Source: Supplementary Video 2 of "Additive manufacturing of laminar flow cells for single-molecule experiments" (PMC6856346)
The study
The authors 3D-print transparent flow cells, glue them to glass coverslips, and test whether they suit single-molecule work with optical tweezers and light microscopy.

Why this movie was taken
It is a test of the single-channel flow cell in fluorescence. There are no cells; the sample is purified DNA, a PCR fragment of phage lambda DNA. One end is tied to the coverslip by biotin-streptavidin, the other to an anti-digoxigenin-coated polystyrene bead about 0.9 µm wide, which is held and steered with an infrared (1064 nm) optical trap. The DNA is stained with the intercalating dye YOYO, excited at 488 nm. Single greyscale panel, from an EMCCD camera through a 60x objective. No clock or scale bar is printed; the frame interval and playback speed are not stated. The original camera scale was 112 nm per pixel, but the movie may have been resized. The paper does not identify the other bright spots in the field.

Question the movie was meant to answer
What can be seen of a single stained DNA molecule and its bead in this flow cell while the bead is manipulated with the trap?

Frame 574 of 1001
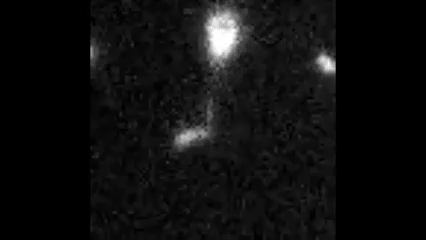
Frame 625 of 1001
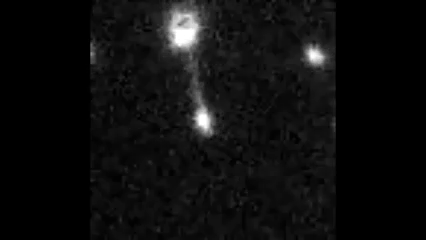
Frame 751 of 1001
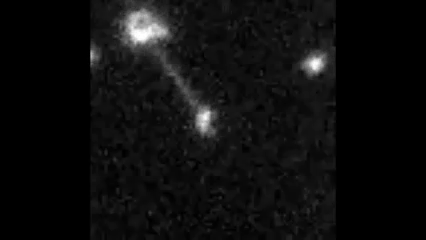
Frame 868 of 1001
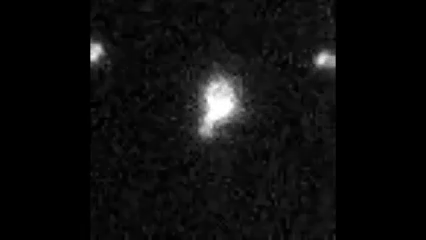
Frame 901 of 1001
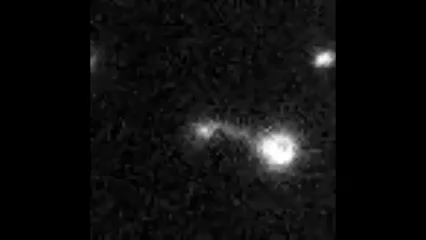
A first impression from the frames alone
A mobile DNA coil beside the anchor repeatedly opens into a sideways streak that meets the tether at a corner. Frames: the strand ends at a sharp corner in 571-574 and again at 800, with a bright streak leading off sideways. At 914-1000 a bright mass again lies beyond the strand's base, on the side away from the bead. The corner stays in nearly the same small region while the bead direction changes greatly. Established: a pulled, freely jointed end would straighten rather than hold a sharp corner, so the corner is probably pinned. Inference: the streak is DNA outside the load path. It could be a second fragment tied nearby, or the tether's own tail if the duplex is pinned at an internal site. The second case would mean the loaded segment is shorter than the PCR fragment, which would matter for any force-extension fit.

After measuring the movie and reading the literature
A second DNA coil beside the pulled strand
In this one movie, the bright blob at the foot of the pulled DNA has its own fixed point about 0.3 µm from the strand's foot, so it is most likely a second, unpulled DNA molecule whose normal wriggling makes the strand sometimes seem to turn a corner.

Limits first. This is one tether in one movie, with one whole neighbouring coil as brightness reference, and the number of molecules could not be tested directly. In frames 1-165 the key geometry is equivocal.

The first reader saw a bright, mobile coil beside the tether's foot that sometimes opens sideways, so the strand seems to end at a corner. The streaks are real. They are not special to the later half: 56 of 397 measurable frames are clearly elongated, from frame 43 on.

The corner is what changes on measurement. One movie pixel is about 38 nm. I fitted the straight part of the strand while the bead was steered through widely different directions. The lines meet at one point, unmoved when any direction is left out. The coil has a different fixed point, 8.5 px or 0.32 µm away, found both from its mean centre and from where its streak axes cross. Of 264 strand lines able to tell the two apart, 226 favour the strand's own point; before frame 165 only 10 of 25 do. Of 56 streak axes, 44 favour the coil's own point. Pasted real coils and synthetic strands were recovered where I put them, so the method does not create the gap. Streaks take every angle to the strand about equally.

The amount of DNA agrees. The coil gives 1.08 times the neighbour's signal and the strand about 0.8, together about two molecules, with clipping and unknown gamma as caveats. The strand reaches about 4.2 µm to the bead surface, near the 4.1 µm of unstained 12 kb DNA, leaving little for a tail.

Simple simulations sort the options. A 12 kb chain tied at the second point matches the coil's centre, streak root and elongation. A tail from the strand's pin would be rooted there. A loop between the two points would sit midway and move less.

The best reading is a second end-tied fragment near the loaded one (about 85%). The first reader offered this; the alternative, a tail beyond an internal pin, is disfavoured. A joined molecule pinned twice with a free tail is not excluded. Against the main reading, a chance neighbour this close is about a 1% event, and the coil moves more slowly than its neighbour.

The paper calls this a single anchored DNA and was not found to mention the coil; its Fig. 1d shows a clean strand. Fluctuating end-tied DNA is well known. The lesson is modest: a coil at the anchor need not belong to the pulled molecule.

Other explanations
1. Tail of the tether beyond an internal pin (about 6%). For: gives a corner and a mobile mass; 12 of 56 axes pass nearer P; strand lines in frames 1-165 are equivocal. Against: a simulated tail tied at P has centroid and streak root within 0.6 px of P, not 8.5 px away, as does a pasted real coil to within 1.3 px; strand plus coil is about 1.9 neighbours, not 1; the loaded segment is already about a full fragment long.
2. Loop of the same DNA pinned at P and a second point (about 2%). For: two fixed points. Against: a simulated 12 kb loop centres midway, (127.4, 119.0), with scatter only 2.9 px and 97th-percentile aspect 1.49; observed centre is (130.5, 117.4), scatter 4.4-4.8 px, aspect 1.84.
3. A joined or overlong molecule pinned at P and again at T with a free tail from T (included as the novel case, about 4%). It predicts the same two points and the same signal; not separable here.
4. Several fragments, or a fragment plus a fixed speck (about 3%). For: ratio slightly above 1. Against: the whole mass moves and opens.
5. Bend of one loaded strand, codec or drift artefact (<1%). Against: streak axis random relative to pull; neighbour does not move with it.

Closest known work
Nearest opened: PMC6473708 (passages), a review of end-tethered DNA at channel walls. Same: surface-tied chains that fluctuate thermally about an anchor. Differs: no bead-loaded strand with an unloaded coil beside it. Left as new: only this instance, in which a neighbouring coil within 0.32 µm passes for part of the pulled tether.
Others opened in passages: PMC8398817 verifies one molecule per bead by overstretching, which counts load-bearing DNA and would miss an unloaded neighbour; PMC5831119, sideways-pulled DNA lit by bound protein, no anchor coil in the passages; PMC3799460, YOYO lengthening, used only for length; PMC3411724, multiplexed bead tethers, nothing relevant found. PMC2913797 (listing only), biotin/digoxigenin lambda tethers on a coverslip, not opened. Search was limited to titles and abstracts of open papers.

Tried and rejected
One shared pin: contradicted by 226 of 264 discriminating lines and 44 of 56 streak axes, though not by frames 1-165 (10 of 25). Offset from strand subtraction: rejected with composites of real coils. Offset from line fitting beside a bright coil: rejected, synthetic strands pinned at the coil are recovered at the coil. Simple tail from P and simple loop P-T: simulated and rejected. Slack reservoir of one molecule: mass barely changes with extension (r = -0.20). Stage drift or shared motion: rejected. A strict aspect >2 cut left one frame (569), so 1.35-1.7 was used; cuts 1.45-1.7 agree. Strand brightness in a check was unreliable for bead-right frames and was remeasured in a check. Brightness is not converted to base pairs: display clips, gamma unknown, and summed signal differs by about 12-15% between low-peak and high-peak frames.

